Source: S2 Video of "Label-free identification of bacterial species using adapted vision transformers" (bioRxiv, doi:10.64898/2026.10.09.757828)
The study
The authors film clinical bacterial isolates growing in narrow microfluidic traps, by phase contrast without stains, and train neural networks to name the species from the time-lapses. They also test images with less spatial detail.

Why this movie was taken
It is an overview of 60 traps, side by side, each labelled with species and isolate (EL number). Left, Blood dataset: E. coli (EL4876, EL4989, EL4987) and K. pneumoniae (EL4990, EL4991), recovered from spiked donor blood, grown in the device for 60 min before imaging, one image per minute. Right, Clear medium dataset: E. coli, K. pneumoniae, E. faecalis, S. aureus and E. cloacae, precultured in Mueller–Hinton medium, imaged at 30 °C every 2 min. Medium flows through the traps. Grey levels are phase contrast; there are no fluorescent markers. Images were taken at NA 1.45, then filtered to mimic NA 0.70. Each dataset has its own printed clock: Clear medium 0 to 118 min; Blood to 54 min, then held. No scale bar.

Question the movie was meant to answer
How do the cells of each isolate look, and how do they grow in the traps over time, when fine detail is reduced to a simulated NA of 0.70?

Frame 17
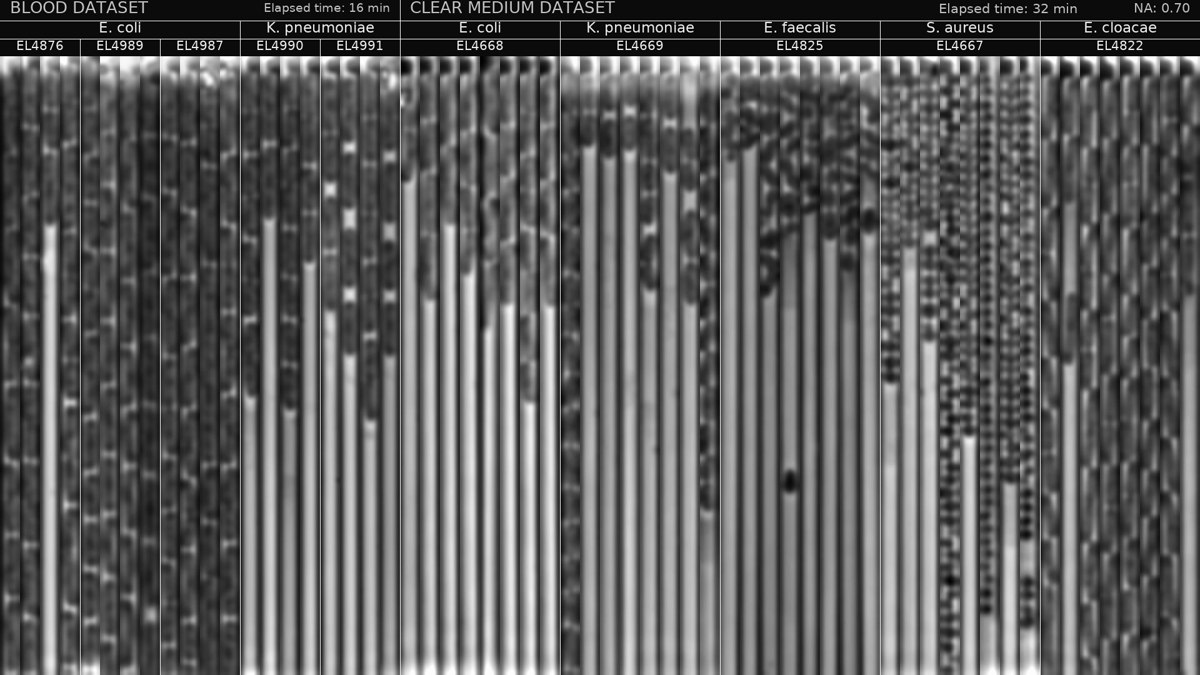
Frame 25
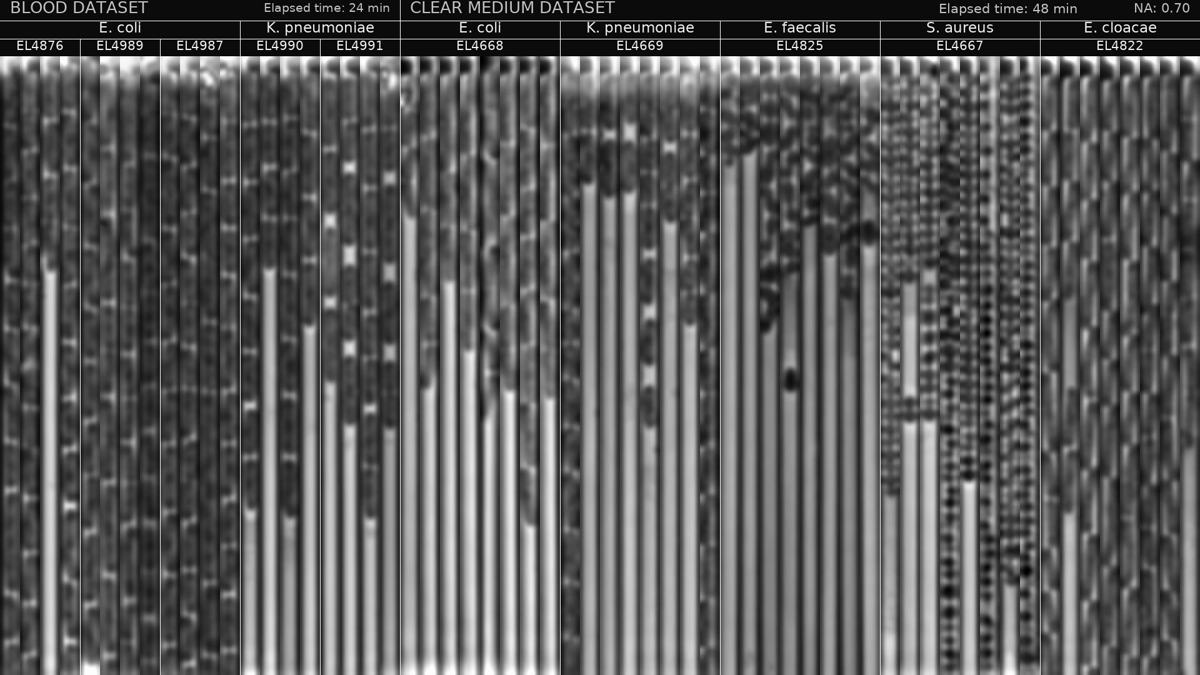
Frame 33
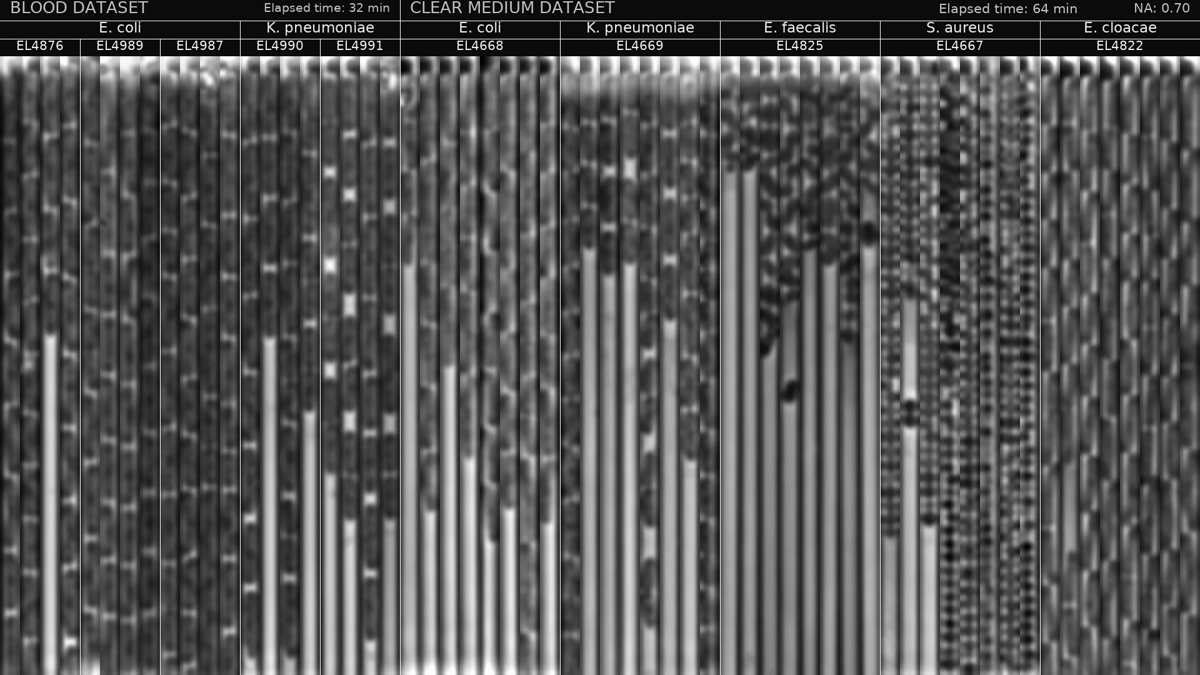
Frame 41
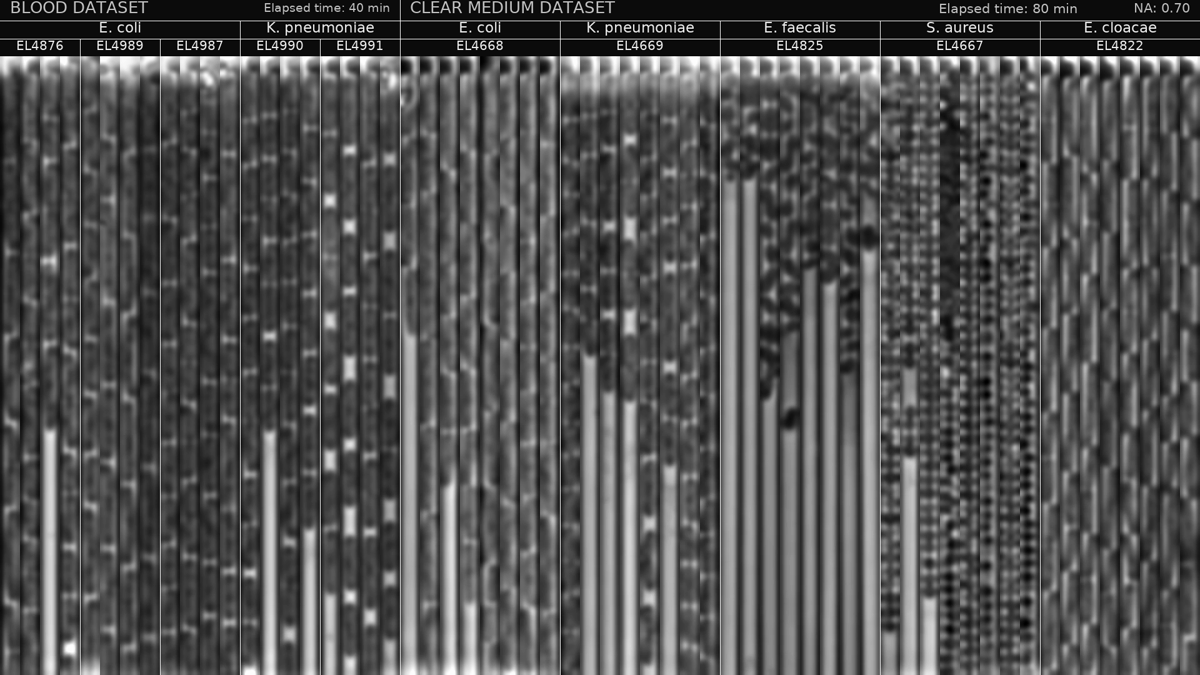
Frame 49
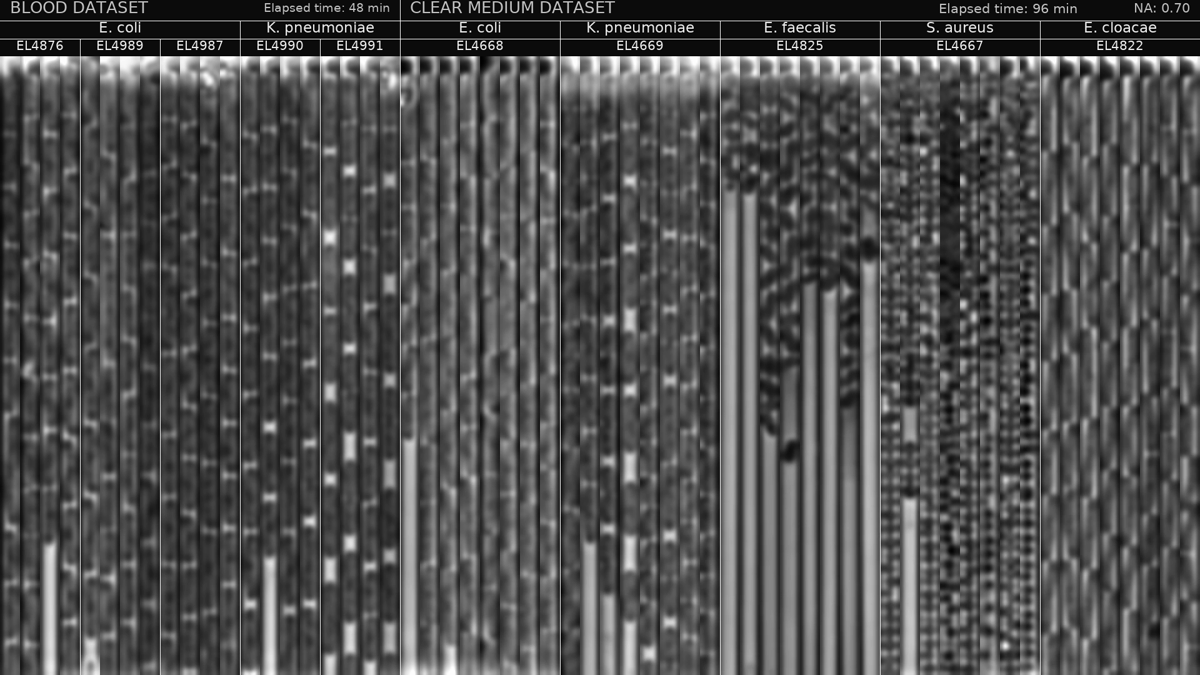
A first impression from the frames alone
EL4991 cells hold apart and their gaps slowly widen, although flow should press them together. Seen: small bright gaps between EL4991 cells at about 15 min are clearly taller by 40–53 min while travelling outward with the column. EL4990, the same species in the same dataset, mostly shows thin junctions. Elsewhere in the movie a detached body drifts inward, which implies flow toward the barrier (seen only in the clear-medium set). Passive fluid pockets between stiff cells should then stay constant or close. Inference: something resists closure or adds volume between cells, such as hydrated capsule, sticky wall contact that makes cells separate as they grow, or leakage of fluid past the cells. If capsule does it, an untreated phase-contrast movie would be reporting a surface trait of the isolate.

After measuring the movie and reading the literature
Klebsiella gaps widen, then jump within one minute
In the traps shown of one Klebsiella isolate, clear gaps between neighbouring cells widen as the column grows and then jump wider together in the last minute while the cells themselves grow normally, which hints at an outside change in load, although the cause was not tested.

No cause could be tested: there is no pressure log, flow reversal, capsule stain or mutant, and cell width was not measured. What follows separates what is seen from what is guessed.

Seen. EL4991 cells stand apart and the spaces between them widen on average: 26 of 26 long-tracked junctions in four traps have a positive slope, median 0.365 px/min, and the filtered and unfiltered movies agree. Widening is not special to this isolate. EL4990 and three E. coli isolates widen too, 3.6 to 6.4 times more slowly in pixels, and once gaps are open the relative rate in EL4991 (0.024/min, n=16) is not above EL4990 (0.034/min, n=3). Some EL4991 gaps shrink for minutes. One of the four EL4991 traps has no wide gap at frame 54, and one EL4669 trap has five by frame 60.

The first reader missed a sudden event. Between frames 54 and 55, EL4991 gaps grow by a median 1.38 (83% of 24 above 1.1), and in a further trap in S10 Video by 1.45 (5 of 5). Cell segments grow 3.6 to 3.7%, close to a usual minute. Fig 1j and S7 Fig show it too. That makes 6 of 6 EL4991 traps seen, five measured, out of 31 in the dataset. None of four EL4990 traps jumps, and 11 of 12 E. coli traps do not. Skipped frames would have lengthened the cells more.

Guessed. The synchrony suggests an outside change in load, such as pressure or flow at the end of the run, so that gap length depends on load (about 0.6). The earlier study with this type of chip used a regulated 200 mbar, but nothing is recorded here. Which way flow pushes is not established; specks in EL4990 traps seem to move mostly outward ahead of the cells (by eye), which speaks against the reader's premise. Capsule or gel is neither shown nor excluded.

Known. The nearest opened paper reports sudden pressure release in E. coli channels, with the cells lengthening (PMC5938360). What is left as new is small: here the spaces jump. The source paper pictures this but, in the passages read, does not discuss it. Isolate and run are confounded, so the decisive test is a deliberate pressure step on EL4990 and EL4991 in one chip. Until then, the last EL4991 frame should be used with care.

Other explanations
(a) Capsule or secreted polysaccharide between poles. For: widening in px/min about 3.8x faster in EL4991 than EL4990; open-gap growth is compatible with growth in proportion to cells. Against: trap 3 lacks wide gaps before the jump; one EL4669 trap has them; 0.7-2 um is long for two attached capsule layers (established knowledge). Gap brightness looks like free lumen, by eye only, and a hydrated gel might look the same. Untested. Sole cause 0.12; contributor 0.3.
(b) Cell diameter or shape gives a looser seal and lets medium in. For: needs no new material. Against: nothing direct; cells look channel-filling by eye; width not measured. Contributor 0.3.
(c) Sticky wall contact. For: wall friction is known in such channels. Against: kymograph paths are smooth. 0.1.
(d) Skipped frames explain the jump. Against: 6-12% column stretch needs about 2-4 min, but cells grew 3.6-3.7%, and EL4991 gaps grew 38-45%. 0.05.
(e) Filter, registration or optical artefact. Against: present in unfiltered S1 and S10, and in frames 52-55 the barrier stays in place (by eye). Below 0.03.
(f) Jump produced by the cells themselves. Against: simultaneous in separate traps. 0.1; not tested.

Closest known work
Nearest opened: PMC5938360 (passages): E. coli in mother-machine channels, wall friction builds pressure and sudden release lets cells lengthen by 25%. Same: confined column, abrupt release. Differs: dead-end channels, the cells expand, and the cause is better documented. Left as new here: in EL4991 the spaces, not the cells, jump, in 6 of 6 traps seen. PMC12416834 (passages): earlier label-free study, 200 mbar back-channel pressure; gap length not reported in the passages returned. PMC5569112 (not opened; abstract): matrix osmotic swelling in V. cholerae biofilms, a lead for rival (a) only. Searches on Klebsiella capsule and traps or spacing gave no match; limited search.

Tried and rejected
Filter artefact (S1 and S2 agree). Skipped frames (cell growth normal). Movie-wide jump (0 of 4 EL4990 and at most 1 slight rise among 12 E. coli traps). Species-wide trait (EL4990 and most EL4669 traps differ). Strict isolate trait (EL4991 trap 3 thin until the jump). Claim that EL4991 gaps grow faster in every sense: withdrawn, since the relative rate is not higher than EL4990 (n=3). Claim that the jump supports inward flow: withdrawn. Tracking across the jump kept only 13 EL4991 junctions, so matched edges were used (n=24); matching was automatic and may include a few wrong pairs; a pale-cell patch in trap 1 inflates one reading.

